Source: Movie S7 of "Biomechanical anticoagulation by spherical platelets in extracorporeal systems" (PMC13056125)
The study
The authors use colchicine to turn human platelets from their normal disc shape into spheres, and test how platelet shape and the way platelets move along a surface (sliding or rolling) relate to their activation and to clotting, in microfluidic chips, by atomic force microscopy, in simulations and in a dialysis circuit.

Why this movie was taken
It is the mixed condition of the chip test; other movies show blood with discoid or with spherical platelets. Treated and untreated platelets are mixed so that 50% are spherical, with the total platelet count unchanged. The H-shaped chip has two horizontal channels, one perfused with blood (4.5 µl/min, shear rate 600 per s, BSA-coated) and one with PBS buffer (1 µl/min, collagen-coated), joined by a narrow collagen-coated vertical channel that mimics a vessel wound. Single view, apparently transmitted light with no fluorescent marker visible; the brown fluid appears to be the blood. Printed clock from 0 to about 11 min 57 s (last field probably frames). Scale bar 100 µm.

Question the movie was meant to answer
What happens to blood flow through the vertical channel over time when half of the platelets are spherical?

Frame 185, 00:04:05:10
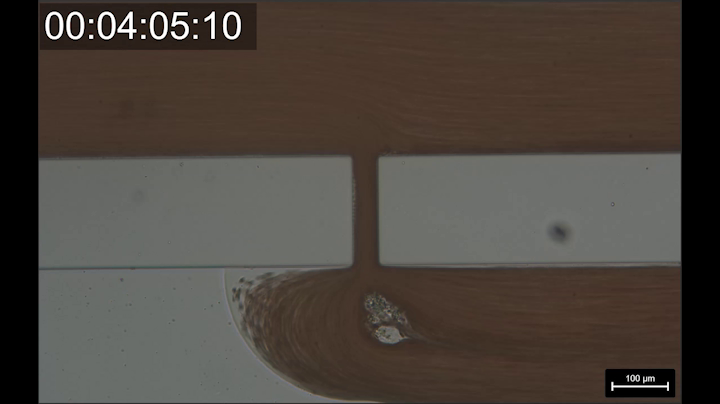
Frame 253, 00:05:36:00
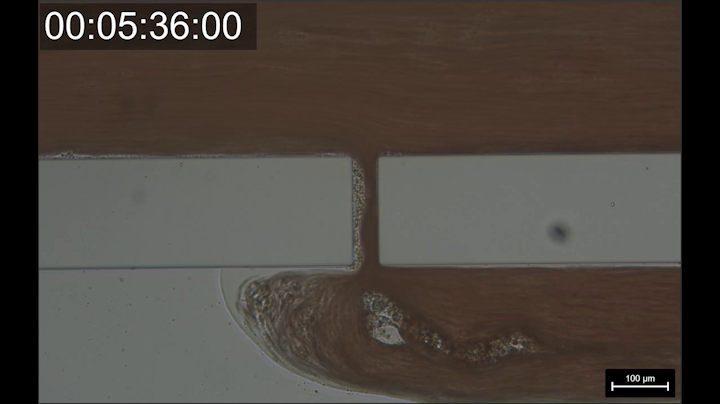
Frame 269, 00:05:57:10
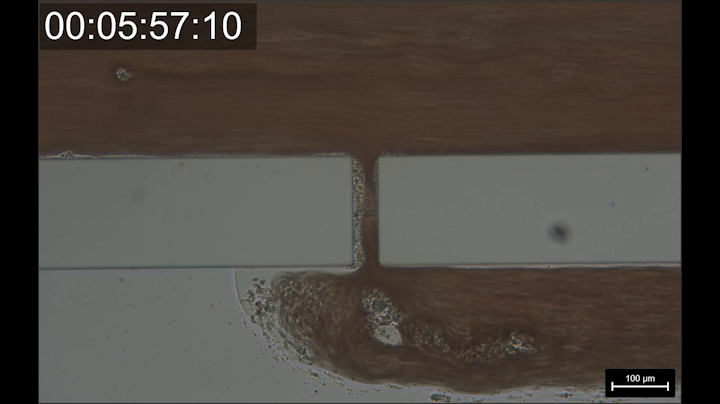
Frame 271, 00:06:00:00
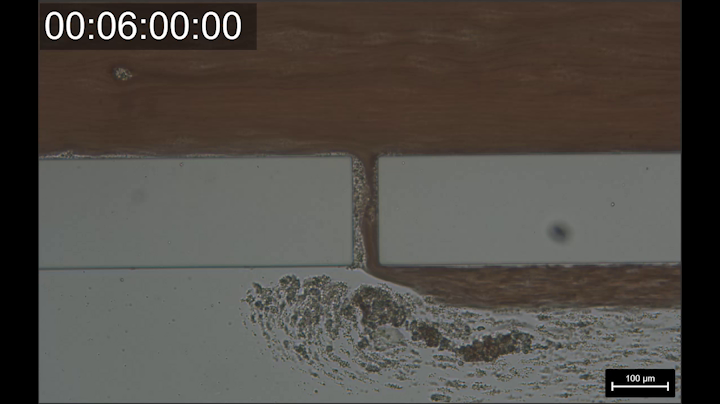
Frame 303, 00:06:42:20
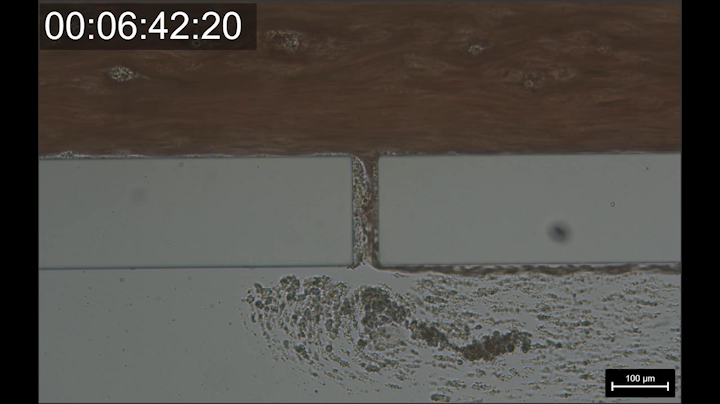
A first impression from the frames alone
Deposits switch on at several separate sites within about two minutes, after nearly four minutes of little growth. Seen: until about 3 min 56 s the bore is clean and the anchored clump gains only one ready-made piece. Then the bore row appears (3 min 56 s), the row thickens, chain aggregates appear (by 5 min 5 s), rough material collects at the plume nose, texture appears along the BSA-coated vessel wall upstream (clear by 5 min 5 s to 5 min 36 s), and an aggregate attaches in the vessel by 5 min 53 s. These sites differ in coating, flow and position, and some lie upstream of the wound. Inference: near-synchrony points to a change in the incoming blood (a timed thrombin burst, or activation in the syringe or tubing) rather than only a local collagen response. The sealing time could then report blood age as much as platelet shape. Local growth becoming visible only past a size threshold is an alternative.

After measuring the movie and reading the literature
Clotting starts late, site by site
In one blood-filled wound chip with half of the platelets made spherical, the wound channel's left wall stayed bare for almost four minutes and deposits then appeared at many places over the next two minutes, one after another and not on every wall; why they waited was not tested.

What could not be tested comes first: no thrombin, P-selectin, blood-age or inhibitor data exist for this chip, and the one available repeat, the discoid movie, went against a common switch.

In this single chip the quiet period is real. The wound channel's left wall does not thicken from 173 to 229 s, then grows at about 0.20 um/s from 237 s; growth slowly crossing a visibility limit fits worse. The following two minutes are busy: 19 of 26 strips acquire fixed texture by 350 s, but only 13 within a minute of the first. Bore left (5/5), nose (2/2) and upstream BSA wall (7/7) start, the bore right wall partly and late (3/5), the downstream BSA wall not at all (0/5). The leading sites keep their times under three baselines; the upper right wall does not. Two listed onsets, the wake piece and the vessel aggregate, are step arrivals.

The upstream BSA wall is difficult to explain by wound products, since flow runs towards the wound. That favours something carried in the blood. Against a blood-wide trigger acting alone stand the walls that stay bare. Against a sudden change in the blood stand early pieces at about 58 and 164 s, and specks at the mouth corner by frame 120. A cell-poorer layer also bordered the upstream wall and bore left from about 60 to 170 s; bore onset follows its end by 60-65 s, so part of the lag may be a perfusion event.

The discoid chip has left-wall deposit in its first frame, and its other onsets scatter from 117 to 244 s. Left thicker before right holds in both chips that sealed. The spherical chip cannot be timed.

The paper plots no 50% time course and discusses no onset order. Its Fig. S1G pictures a dark channel with clusters elsewhere at 2 min, and at 8 min platelet and fibrinogen label in the channel and along the BSA wall beside the mouth. Citrated blood with a recalcification step was used, and such blood over collagen has a reported fibrin lag of 241 +/- 39 s. A clotting clock with site-specific delivery is my leading account at about 45%; the match in time may be chance. That sealing time partly reports blood age remains an untested caution. Perfusing aliquots at set times after recalcification, with and without a contact-pathway inhibitor, would settle it.

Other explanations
A. Near-wall layer reset at about 170 s (about 25%). For: surfaces bordered by the pale layer start first, and bore onset is 60-65 s after it recovers. Against: before about 60 s the layer was normal without deposit, but the open view of that wall lasted only about 35-50 s, too short to exclude this.
B. Local collagen-started growth crossing a detection limit (about 15%). For: left before right in 2 of 2 sealing chips. Against: kink fits better than exponential or quadratic; BSA wall joins.
C. Seeding by aggregates shed from the inlet (about 12%). For: step arrivals at frames 124, 222, 267; Fig. S1G2 clusters off the wound at 2 min. Against: bore left is a continuous layer thickening steadily. Likely for the wake and vessel pieces.
D. Optical artefact (about 3%). Against: pillar and PBS 0 of 2, fixed view. Slowing flow may add texture in nose and vessel: one vessel patch passes at 304 s before any aggregate is attached, which looks like this.

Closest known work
Nearest: PMC12938410 (Smart Clot; passages read). Same: recalcified citrated blood, collagen, flow (300 per s), lag 241 +/- 39 s for fibrin taken as onset of thrombin generation. Differs: one coated surface, fluorescence, no colchicine, no site comparison.
PMC6064720 (passages read): fibrin at about 300 s over collagen at low CTI, about 200 s without, blocked by anti-FXI; handling plastics activate blood. Differs: platelets accumulate continuously.
PMC8745329 (passages read): in-line 10:1 recalcification with similar Ca/Mg; rise at about 4 min on collagen/TF, slower without TF.
PMC3552855 (passages read): surface lag to 1% platelet cover; recalcified citrate lowers accumulation. CTI present.
PMC13056125: source.
Left as new: only the site-by-site order in one chip, including BSA wall upstream of the wound.

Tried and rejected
Mean brightness as onset: set by the pale layer. Baseline 119-199 s: contains the 165 s pulse, gave false early crossings; replaced by 176-229 s and checked with two others. +4 SD threshold: one false crossing in the S1 pillar (139 s), so +6 SD is used for counts. S1 dark-threshold edge tracking failed early; S1 texture before its splice does not separate left from right (5.6 and 5.8), so the 17 s left deposit is by eye. S2 timing rejected. A strict wound-to-upstream order: rejected, the farthest upstream strip starts first among upstream strips.

